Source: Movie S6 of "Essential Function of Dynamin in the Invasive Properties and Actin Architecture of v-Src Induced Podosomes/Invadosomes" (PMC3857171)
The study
The authors study the GTPase dynamin at invadosomes, actin-based adhesion structures that can group into rings (rosettes), in mouse embryonic fibroblasts transformed with v-Src. They use dynamin 1/2 double-knockout (DKO) cells and light inactivation of dynamin 2 fused to the photosensitizer KillerRed.

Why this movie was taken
It is a control for the light itself. A live DKO-v-Src fibroblast expresses paxillin-GFP (adhesion marker) and dynamin 2 fused to pTRFP, a red protein with a similar spectrum to KillerRed but described as more photostable. Imaging was paused for about 45 s of irradiation; the frame at which this happens is not given. Judging by the colours, left is probably paxillin-GFP and middle dyn2-pTRFP, both in inverted grey (dark = more signal), and right the merge (green and red). Rate 0.066 Hz, about 15 s per frame; 80 frames, about 20 min. No clock or scale bar. The match rests on file order and caption; the frames carry no labels.

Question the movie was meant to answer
How do the invadosome ring and the two signals behave over time when a cell with non-KillerRed-tagged dynamin is irradiated?

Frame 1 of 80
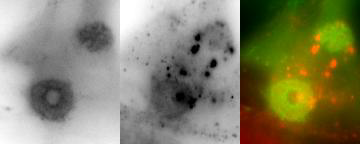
This v-Src fibroblast has built two invadosome assemblies on its underside, which is what constitutive Src signalling drives: actin-rich adhesions that cluster and can spread into rosettes. One is already a rosette, with paxillin-GFP in a broad band around a paxillin-poor centre. The other is a smaller, mottled disc without a clear hole, perhaps a younger cluster that has not yet opened into a ring, though a single frame cannot tell its age.

In other work, such rings persist by turnover, with actin and adhesion proteins constantly exchanging and new units often forming at the outer edge as inner ones dissolve. Dynamin 2, a GTPase best known for cutting endocytic vesicles from the membrane, also associates with invadosome actin. Because the cell lacks its own dynamin 1 and 2, the tagged dynamin 2 is probably what supports these functions here. It forms a diffuse haze over the rosette and a weaker one over the disc, plus intense spots between them and over the rosette's inner edge. The larger spots have little matching paxillin and are probably endosomes or overexpression aggregates, not adhesion sites.

KillerRed damages its fusion partner through light-generated reactive oxygen. With pTRFP instead, the experiment asks whether irradiation alone disturbs the rosette. Both assemblies are intact now; their dynamics are not yet visible.

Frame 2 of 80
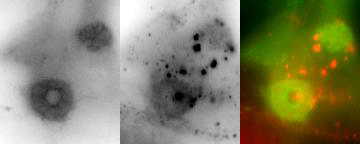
The dynamin 2-bearing compartments are moving on a timescale at which the adhesions are still. Within about 15 s the large body beside the disc changes from an elongated, lobed shape to a compact one. Its neighbours shift slightly, and several fine puncta between the two assemblies change position or come into view. Such restlessness fits endosomes being jostled or carried along the cytoskeleton, with small carriers moving in and out of the focal plane. It leans slightly toward membrane compartments over fixed clumps, but drifting aggregates could also move this way, and the puncta cannot be matched one to one at this frame interval.

The paxillin band of the rosette keeps its outline and its centre, and the disc remains unopened. The dynamin 2 haze over the rosette also persists, so this pool stays with the adhesion while the spots rearrange. Molecules may still be exchanging within both structures, because steady-state turnover would leave their shape unchanged.

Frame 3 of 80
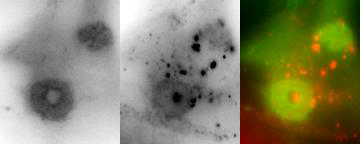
The dynamin 2-bearing bodies keep moving independently of one another and of the adhesions. The large one at the rosette's inner edge shifts a little further over the paxillin-poor centre. In the small pair just above the rosette, the upper body steps sideways toward the disc while the lower one edges the opposite way; the larger pair between the assemblies makes no such divergent move. Neighbours moving in different directions rule out simple drift of the cell or stage, and probably reflect local cytoskeletal forces or short transport steps.

The body beside the disc, compact a frame ago, looks notched and lobed again, so its earlier rounding was not lasting fusion. It is probably several touching compartments that jostle, or one that deforms. Some apparent separation may come from slightly sharper focus.

The paxillin band and its centre hold their outline, and the disc stays closed. The dynamin 2 haze still overlaps the rosette, so remodelling of the adhesions is too slow to see in 15 s. Nothing yet suggests a response to irradiation.

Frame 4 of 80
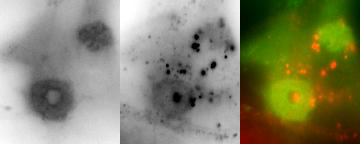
The large dynamin 2-bearing bodies are now behaving as clusters of smaller units. A small round lobe stands out from the lower side of the body beside the disc, and the elongated body above the rosette resolves into two touching spheres. This supports the earlier reading of several compartments in contact over one deforming body. Slightly sharper focus could reveal existing boundaries, so I would not call either change fission, even though dynamin is a membrane-cutting enzyme.

Movement is also uneven. In the pair nearest the rosette's upper edge, the lower body moves toward its partner, while the larger pair between the assemblies and the body over the rosette's centre barely move. Intermittent motion like this fits organelles that are transported briefly and then tethered or confined, though passive jostling is not excluded.

The rosette keeps its paxillin band, its centre and its dynamin 2 haze. The disc looks more finely mottled, perhaps also from focus, but has not opened.

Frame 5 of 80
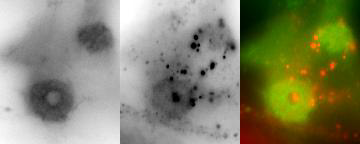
One dynamin 2-bearing compartment has made a clear transport-like step. In the small pair above the rosette, the lower body leaves its nearly stationary partner and moves to the rosette's upper edge, covering roughly a sixth of the rosette's diameter in 15 s. It approached that partner in the previous interval, so its motion has reversed. Back-and-forth steps like this are typical of endosomes pulled by opposing microtubule motors, which is my guess here, since neither tracks nor motors are labelled. The two touching spheres nearby hardly move.

Beside the disc, the cluster separates into one large body and two small ones with visible gaps. Its units were therefore only touching or tethered, not fused. This supports the cluster reading and needs no membrane cutting by dynamin. The body over the rosette's centre also becomes more lobed.

The paxillin ring and the disc remain stable, so the arriving compartment has no visible effect on the adhesion so far.

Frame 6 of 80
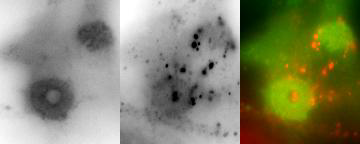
The dynamin 2-bearing compartments are now drawing closer together, the reverse of the separation seen beside the disc. The two touching spheres above the rosette become one compact body with a small bump. That could be fusion, but one sphere lying over the other would look the same, and the earlier lobed body that rounded up and then came apart argues for caution. The larger pair between the assemblies also closes its gap, and the lower member gains a tail where a faint punctum lay between them, so that punctum has probably docked or been caught up. Contacts that form and break within tens of seconds are typical of endosomes, which is still an inference here.

The cluster beside the disc keeps its separate units, so their spacing is not just a momentary fluctuation. The compartment that stepped to the rosette's edge now barely moves, consistent with a pause after transport.

The paxillin ring and disc hold their overall form. Their crisper mottling is probably focus, so it is not evidence of remodelling.

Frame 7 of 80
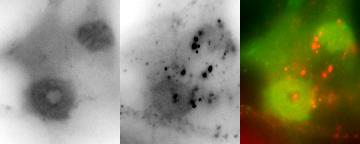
The dynamin 2-bearing compartments keep making and breaking contacts, most clearly beside the disc. There the large body again touches both its small right-hand neighbour and the body above it, while the lowest unit stays separate. The separation I called lasting was therefore only temporary, which fits loosely tethered organelles. The compartment at the rosette's upper edge closes about a quarter of the distance back to its former partner and fades, and the large body over the rosette's centre shrinks to two small lobes, probably as both leave focus. In the pair between the assemblies, the lower member loses its tail and rounds up. Most dynamin 2 bodies also shift together, probably an offset between channels, so only relative motions count.

The adhesions are no longer quite as they were in the first frame. The rosette keeps its ring and centre, but its paxillin band pales on the flank facing the disc while the opposite flank holds, with the largest step in this interval. The disc, still closed, has spread by roughly a tenth in area. Uneven turnover would do this, though a change of focal plane could contribute to the paling. Both changes precede any light dose, so they set the baseline against which a response must be judged.

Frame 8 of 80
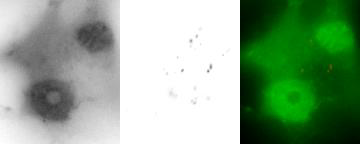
The irradiation has most likely just happened, and it has extinguished most of the pTRFP fluorescence without breaking up the adhesions. Dynamin 2 signal falls abruptly throughout the cell: the haze over the rosette and disc drops below what is visible, and the formerly intense compartments survive only as faint cores. A simultaneous loss in every pool points to photobleaching or a light-induced dark state, not release or degradation of dynamin. The protein is probably still there but unseen, so its presence at the rosette can no longer be judged. Although described as more photostable, pTRFP did not withstand this dose.

Paxillin-GFP keeps its ring, its centre and the unopened disc, so light has caused no immediate collapse; a delayed effect remains possible. Sharper mottling is probably focus again.

The remaining compartments have still moved independently. The lower member of the pair between the assemblies now lies closer to its partner, though the imaging pause probably makes this interval longer than 15 s.

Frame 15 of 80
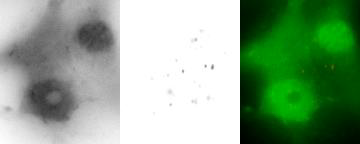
The invadosomes are outlasting the irradiation: nearly two minutes after the dynamin 2 signal collapsed, the paxillin-GFP rosette keeps its band and centre, and the disc is unopened while spreading a few per cent further, as it did before the light. A delayed collapse has therefore not begun. A faint paxillin margin becomes more evident along the rosette's outer side away from the disc, and the cell's left tip gains paxillin, including a small dense spot, probably an anchoring adhesion. Adhesion assembly at the cell edge is thus also continuing.

The dynamin 2 haze has not returned. This makes a quickly reversible dark state less likely and favours bleaching; exchange cannot restore fluorescence if the whole cellular pool was bleached.

Organelle movement also survives the light. The larger pair between the assemblies stays in contact or nearly so until its smaller member jumps away within a single 15 s interval, then holds its new distance, so the earlier approach was another temporary contact. The body beside the disc pales while that pair stays intense, probably through loss of focus. Another compartment becomes visible over the rosette's band, by arrival, refocusing or separation from the nearby lobed body.

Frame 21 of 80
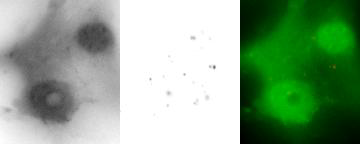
More than three minutes after the dynamin 2 signal collapsed, the rosette is still maintaining itself: its paxillin band surrounds a similarly sized centre, and the disc stays closed while continuing to broaden slightly. The cell edge is more active than the ring. On the side of the left tip facing away from the rosette, the border stays concave and shifts little, but between the tip and the rosette the paxillin-containing margin fills outward, and by the end a small lobe bulges from the rosette's left flank toward an isolated paxillin adhesion there. Protrusion or spreading of thin lamella would explain this, and nothing ties it to the light.

The marked pair of compartments between the assemblies reverses its earlier separation: the smaller member closes roughly two fifths of the gap, much of it within the first 30 s, and then stays near its partner while fading. This approach is slower than the single-frame jump that parted them. Nearer the disc, two bodies merge into one intense spot and then look elongated again, which favours overlap or brief contact over fusion.

Some spots strengthen while others fade and the haze stays absent, which points to focus or movement, not recovery of fluorescence.

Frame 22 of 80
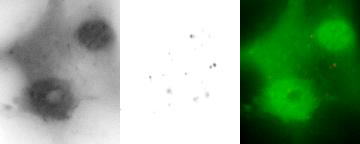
The adhesions show no remodelling of their own in this interval. The rosette, the disc, the cell's left tip and the dynamin 2-bearing spots all shift by a similar amount in the same direction, as expected from stage drift, not from migration or sliding adhesions. Allowing for that, the paxillin band still surrounds its centre and the disc stays unopened. Slightly crisper mottling in the disc and a more irregular outline to the rosette's centre probably reflect focus.

The compartments still move on top of this drift. In the close pair between the assemblies, the smaller member swings from beside its larger partner to a position below it while their spacing barely changes. That pivoting would fit two tethered organelles, though independent movement could give the same result. Next to the disc, the elongated body becomes compact with a faint tail, another reversible-looking change in overlap. The haze remains absent, so there is still no sign of fluorescence recovery.

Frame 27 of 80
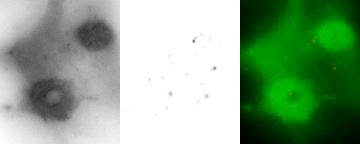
About four and a half minutes after the dynamin 2 signal collapsed, the rosette is still holding its organisation. Its paxillin-poor centre alternates between oval and rounder without a lasting trend, so I would not read this as the ring opening or closing. The disc remains unopened. Around the rosette, the small lobe on its left flank withdraws again, while the isolated adhesion beyond it becomes clearly richer in paxillin. That is probably a focal adhesion maturing at the cell edge, so paxillin recruitment still works after the light dose, though stable outlines cannot show whether molecules in the ring exchange normally.

Beside the disc, the compact dynamin 2-bearing body resolves after about 45 s into an intense spot with a smaller companion above it, while also moving along the disc's flank relative to other compartments. This fits two loosely associated organelles pulling apart, not necessarily membrane fission. In the pair between the assemblies, the smaller member closes on its partner, then appears as a faint neighbour. Its fading, like that of several other spots while the brightest persist, probably reflects movement out of focus or further bleaching, so fusion is not established.

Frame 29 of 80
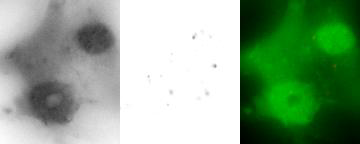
Five minutes after the dynamin 2 signal collapsed, the rosette still holds together, with at most slight reshaping. Its paxillin-poor centre goes from round to a somewhat broader oval over the last 15 s, within the range it has alternated through before, so this is not yet evidence of ring expansion. The faint paxillin apron on the outer flank facing away from the disc bulges a little again, where a small lobe rose and withdrew earlier. Repeated brief protrusion of thin lamella fits this better than steady outward growth of the ring, but focus remains an alternative. The disc stays closed.

The dynamin 2 compartments shift together in the opposite direction from the adhesions, which is most simply a channel offset, not coordinated transport. Relative to one another they move little: the spot beside the disc keeps its small companion, so that association has now lasted about a minute. Near the rosette's upper left edge, an elongated body resolves into a compact spot with a faint partner, probably two neighbouring organelles. Several fainter spots weaken further and no haze returns.

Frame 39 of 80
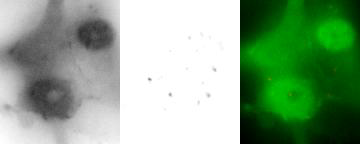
Nearly eight minutes after the dynamin 2 signal collapsed, the smaller invadosome disc begins to reorganise. A pale centre emerges after about 15-30 s and deepens through this interval, where the disc's middle had been as paxillin-rich as its rim. From about midway a dense paxillin focus also builds on its lower flank. Loss of adhesion units in the middle with recruitment at the edge is what conversion of a cluster into a ring would require, and texture in the rest of the disc stays similar, so focus alone is an unlikely cause. The disc is not open.

The rosette keeps its ring; its paxillin-poor centre fluctuates in size without becoming shallower. The bulge on its left flank recedes, and in the last frame a thin paxillin-containing lobe appears outside its outer lower edge, so the margin shifts rather than spreading uniformly. The cell's left tip keeps its concave flanks and a dense paxillin spot, probably an anchoring adhesion.

The intense dynamin 2 spot beside the disc fades from about midway while creeping slightly outward. At the rosette's upper left edge, a spot and its faint partner give way to one stronger spot, by overlap, fusion or refocusing. Without returning haze, this is not general recovery.

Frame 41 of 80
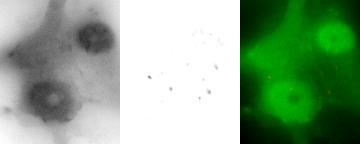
A little over eight minutes after the dynamin 2 signal collapsed, the rosette still holds its ring, and the disc keeps its pale centre. The patch recurs in each successive frame at about the same depth, which supports central thinning over a passing fluctuation, but it does not deepen further here and the disc is not open. The dense paxillin focus on the disc's lower flank also persists. The rosette's paxillin-poor centre is round and well defined.

The thin lobe outside the rosette's lower left edge lasts one more frame and then begins to fade, so it is a short-lived extension, as a ruffling lamella would make, not new ring.

Paxillin structures and dynamin 2 spots shift as groups in opposite directions, most simply drift plus channel offset. Beyond that, the compartment over the rosette moves toward the upper flank relative to the spot at its upper left edge, mostly in the first 15 s, so organelle movement continues. No dynamin 2 haze returns.

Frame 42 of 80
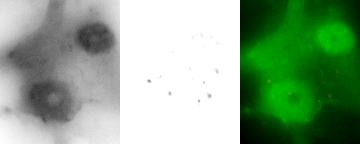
The adhesions essentially hold still in this interval, and most of the apparent dynamin 2 movement is not transport. Nearly every dynamin 2-bearing spot shifts by a similar distance in the same direction, toward the rosette's lower side, while the paxillin-GFP rosette and disc barely move. Organelles scattered across the cell would not be carried in step like this, so a channel offset is the likeliest cause. The residual motion is small: the intense compartments keep nearly their spacing, while two faint ones slide a little way in opposite directions, probably jostling or short transport steps.

The disc keeps a pale spot near its middle, no deeper than before, so central loss of adhesion units is persisting, not advancing. Outside the rosette's lower left edge the thin lobe has almost withdrawn, about 45 s after it appeared, so this margin extends and retracts far faster than the ring changes. A dense paxillin spot on the rosette's lower edge stands out more clearly, probably through sharper focus. Faint dynamin 2 puncta persist near the disc, yet no haze returns, so there is no recovery.

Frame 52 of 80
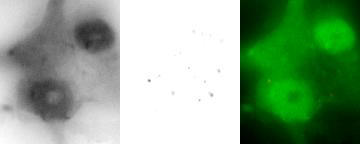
The smaller invadosome disc is now the more active assembly about eleven minutes after the dynamin 2 signal collapsed. The dense paxillin-GFP focus on its lower flank, already present, strengthens over roughly the first two minutes and persists, while the disc becomes slightly wider and denser. Its pale centre is present throughout and grows from a small spot to a broader patch. New units at the edge with thinning inside would enlarge a cluster into a ring, but paxillin in the middle is only a little lower than around it, so the disc is still not a ring.

The rosette keeps its band and centre, and the apron on its left flank becomes clearly richer in paxillin, probably marginal assembly or spreading lamella. Over the rosette, one dynamin 2 compartment creeps toward the centre relative to the nearly stationary spot at the upper left edge, fading as it goes, probably by leaving focus or bleaching. Light has therefore not visibly halted adhesion remodelling or organelle movement.

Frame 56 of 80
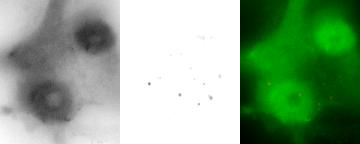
The intense dynamin 2 compartment over the rosette changes from near-stillness to directed movement, about twelve minutes after the dynamin 2 signal collapsed. Relative to the steady spot at the rosette's upper left edge, it barely moves for 30 s, then accelerates away, its longest step coming in the last 15 s. It crosses from above the paxillin-poor centre to the far inner edge of the band. Pause followed by a run fits motor-driven transport, though no tracks are visible. If this is the same compartment, its strengthening corrects my bleaching alternative: the earlier fading was probably loss of focus. Other spots do not brighten together and no haze returns, so this is not recovery.

In the disc, the pale centre persists through every frame beside the dense focus on its lower flank, but it does not deepen, so central thinning has stalled short of a hole. A diffuse paxillin halo darkens beyond the disc on the side away from the rosette, and a thin lobe reaches out again below the rosette's left side; both fit spreading lamella. The isolated adhesion beyond that flank also gains paxillin. The rosette keeps its ring; both assemblies' small common shift is probably drift.

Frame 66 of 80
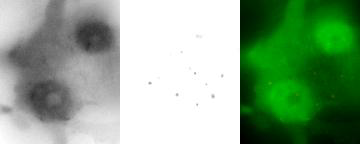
The rosette keeps its ring but begins to lose paxillin from it, about fourteen and a half minutes after the dynamin 2 signal collapsed. The band pales modestly all round, so its contrast with a similarly sized centre falls by about a sixth, and the dense spot on the lower edge weakens. Slow net disassembly would do this; softer focus at the ring could contribute, although the cell's upper border stays sharp and the disc stays as dense. Meanwhile the diffuse apron on the left flank gains a slightly bulging border over the last minute or so, and in the last frame a thin lobe extends outside the lower left edge, like those that came and went before. The margin is thus protruding while the ring itself thins.

The disc keeps its pale centre, which is less crisp at the end, while its lower-flank focus becomes less distinct; opening has not advanced.

The dynamin 2 compartment over the rosette reverses its run, creeping back toward the centre in small steps, so that run was not sustained outward transport. Between the assemblies, a faint spot strengthens almost in place and stays strong, while the intense spot at the upper left edge pales. Opposite changes favour refocusing over fluorescence recovery, and the haze remains absent.

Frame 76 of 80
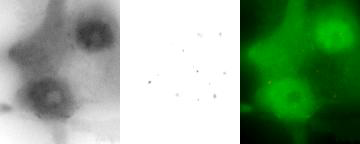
The rosette's margin is withdrawing, about seventeen minutes after the dynamin 2 signal collapsed. The apron on its left flank narrows and loses paxillin, the thin lobe outside the lower left edge fades over the first minute or so and does not return, and the cell border between the rosette and the left tip draws in. Retraction of weakly anchored lamella would explain all three, so the earlier bulging border was not sustained protrusion; thinning could mimic part of it. The isolated adhesion beyond this flank keeps its paxillin, as a firm anchor would. The rosette's band also continues to pale and its lower edge softens, yet the paxillin-poor centre remains recognisable without widening, so the ring is thinning more than expanding. Slow disassembly or loss of focus at the ring are both possible.

The disc stays dense and keeps its shallow pale centre without opening. A dynamin 2 compartment appears over it and strengthens, while the one over the rosette's centre fades almost in place. Opposite changes again suggest focus or movement, and no haze returns.

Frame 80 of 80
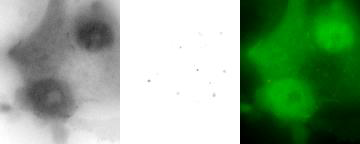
The cell extends its thin margins again while both invadosome assemblies remain, about eighteen minutes after the dynamin 2 signal collapsed. A paxillin-containing lobe becomes distinct beyond the disc, on the side away from the rosette, after about 30 s and persists. Faint lobes also reappear outside the rosette's left side, on either side of the isolated adhesion, the latest of several to come and go there, as ruffling lamella would. The rosette keeps a recognisable band and centre, but the contrast between them is the weakest so far, a little over half its value in the first frame; the disc stays denser and keeps its shallow pale centre without becoming a ring.

The dynamin 2 compartment between the assemblies moves a little away from its neighbours toward the cell's left tip, so organelle movement continues. The one over the disc fades, probably through focus or bleaching, and no haze returns.

In this cell, irradiation bleached dynamin 2-pTRFP without rapidly dismantling the invadosomes. The rosette's paling is late and gradual, and could be ordinary turnover, focus or a mild delayed effect. The result argues against light alone causing rapid collapse, but cannot show that dynamin or molecular turnover was unaffected.

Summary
In this v-Src fibroblast, paxillin-GFP marks two invadosome assemblies: a rosette with a paxillin-poor centre and a smaller, unopened disc. For the first 1.5 min, dynamin 2-pTRFP forms a haze over both, plus intense bodies, probably endosomes or aggregates, that move and touch independently of the adhesions. Already in this baseline the rosette's flank facing the disc pales and the disc spreads by about a tenth. At frame 8 (about 1.75 min nominally, longer with the pause), the haze disappears and the bodies become faint remnants, most simply through photobleaching. The rosette keeps its ring to the end, about 18 min later, with little change for ten minutes or so; from about frame 56 its band slowly pales, so band-to-centre contrast ends near half its starting value. The disc spreads by about a quarter up to frame 22, develops a shallow pale centre from about frame 30 that lasts to the end, and never becomes a clear ring. Surviving dynamin 2 bodies keep moving. Thin lobes extend and withdraw beside the rosette within about a minute, an isolated adhesion there steadily gains paxillin, and a lobe forms beyond the disc at the end.

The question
Partly answered. The rosette present before irradiation (frames 1–7) survives the signal loss at frame 8 and keeps band and centre through frames 22, 42 and 80, with only late, gradual paling. Light with this non-KillerRed fusion therefore caused no rapid collapse. The same group's companion movie S4, with dynamin 2-KillerRed in a cell of the same DKO background, looks different: the ring's centre is lost within about 3 min, and its contrast with the surrounding cell falls by about 40% within 8 min, against about 3% here. That is one cell each. In other Src-transformed fibroblasts, rosettes assembled de novo last a median of about 200 min [PMC5765046], so 18 min of persistence is normal behaviour. The dynamin 2 result is limited: its haze overlaps the rosette beforehand, then falls below visibility and does not return, so later recruitment or loss cannot be judged; display contrast may exaggerate the drop. The irradiation frame is inferred, but the companion irradiation movies lose their red signal just as abruptly. Normal molecular turnover is untested.

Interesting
1. The disc thins centrally for about 12 min without opening, while a dense paxillin focus builds on its lower flank and later weakens. This could be stalled rosette formation, with too little inner disassembly. Confidence is moderate: the change is sustained, but shallow. Actin and paxillin imaging in focus-stabilised z-stacks, with FRAP and unirradiated controls, would test it.

2. Large dynamin 2 bodies repeatedly touch, separate, pause and reverse. They could be tethered endosomes carried by opposing motors. Confidence is high for independent motion, low for identity. Co-imaging Rab5, Rab7 or cargo, with nocodazole, would separate organelles from drifting aggregates.

3. The rosette's band pales late while the disc stays dense and the nearby edge protrudes and retracts. Bleaching of GFP alone would dim both assemblies, so local disassembly or a tilt in focus is more likely. Confidence is high for the paling, low for its cause or any link to light. In the unirradiated companion movie S9, a ring shrinks and re-expands over tens of minutes, so spontaneous remodelling is plausible. TIRF with a membrane marker and matched unirradiated cells would test this.

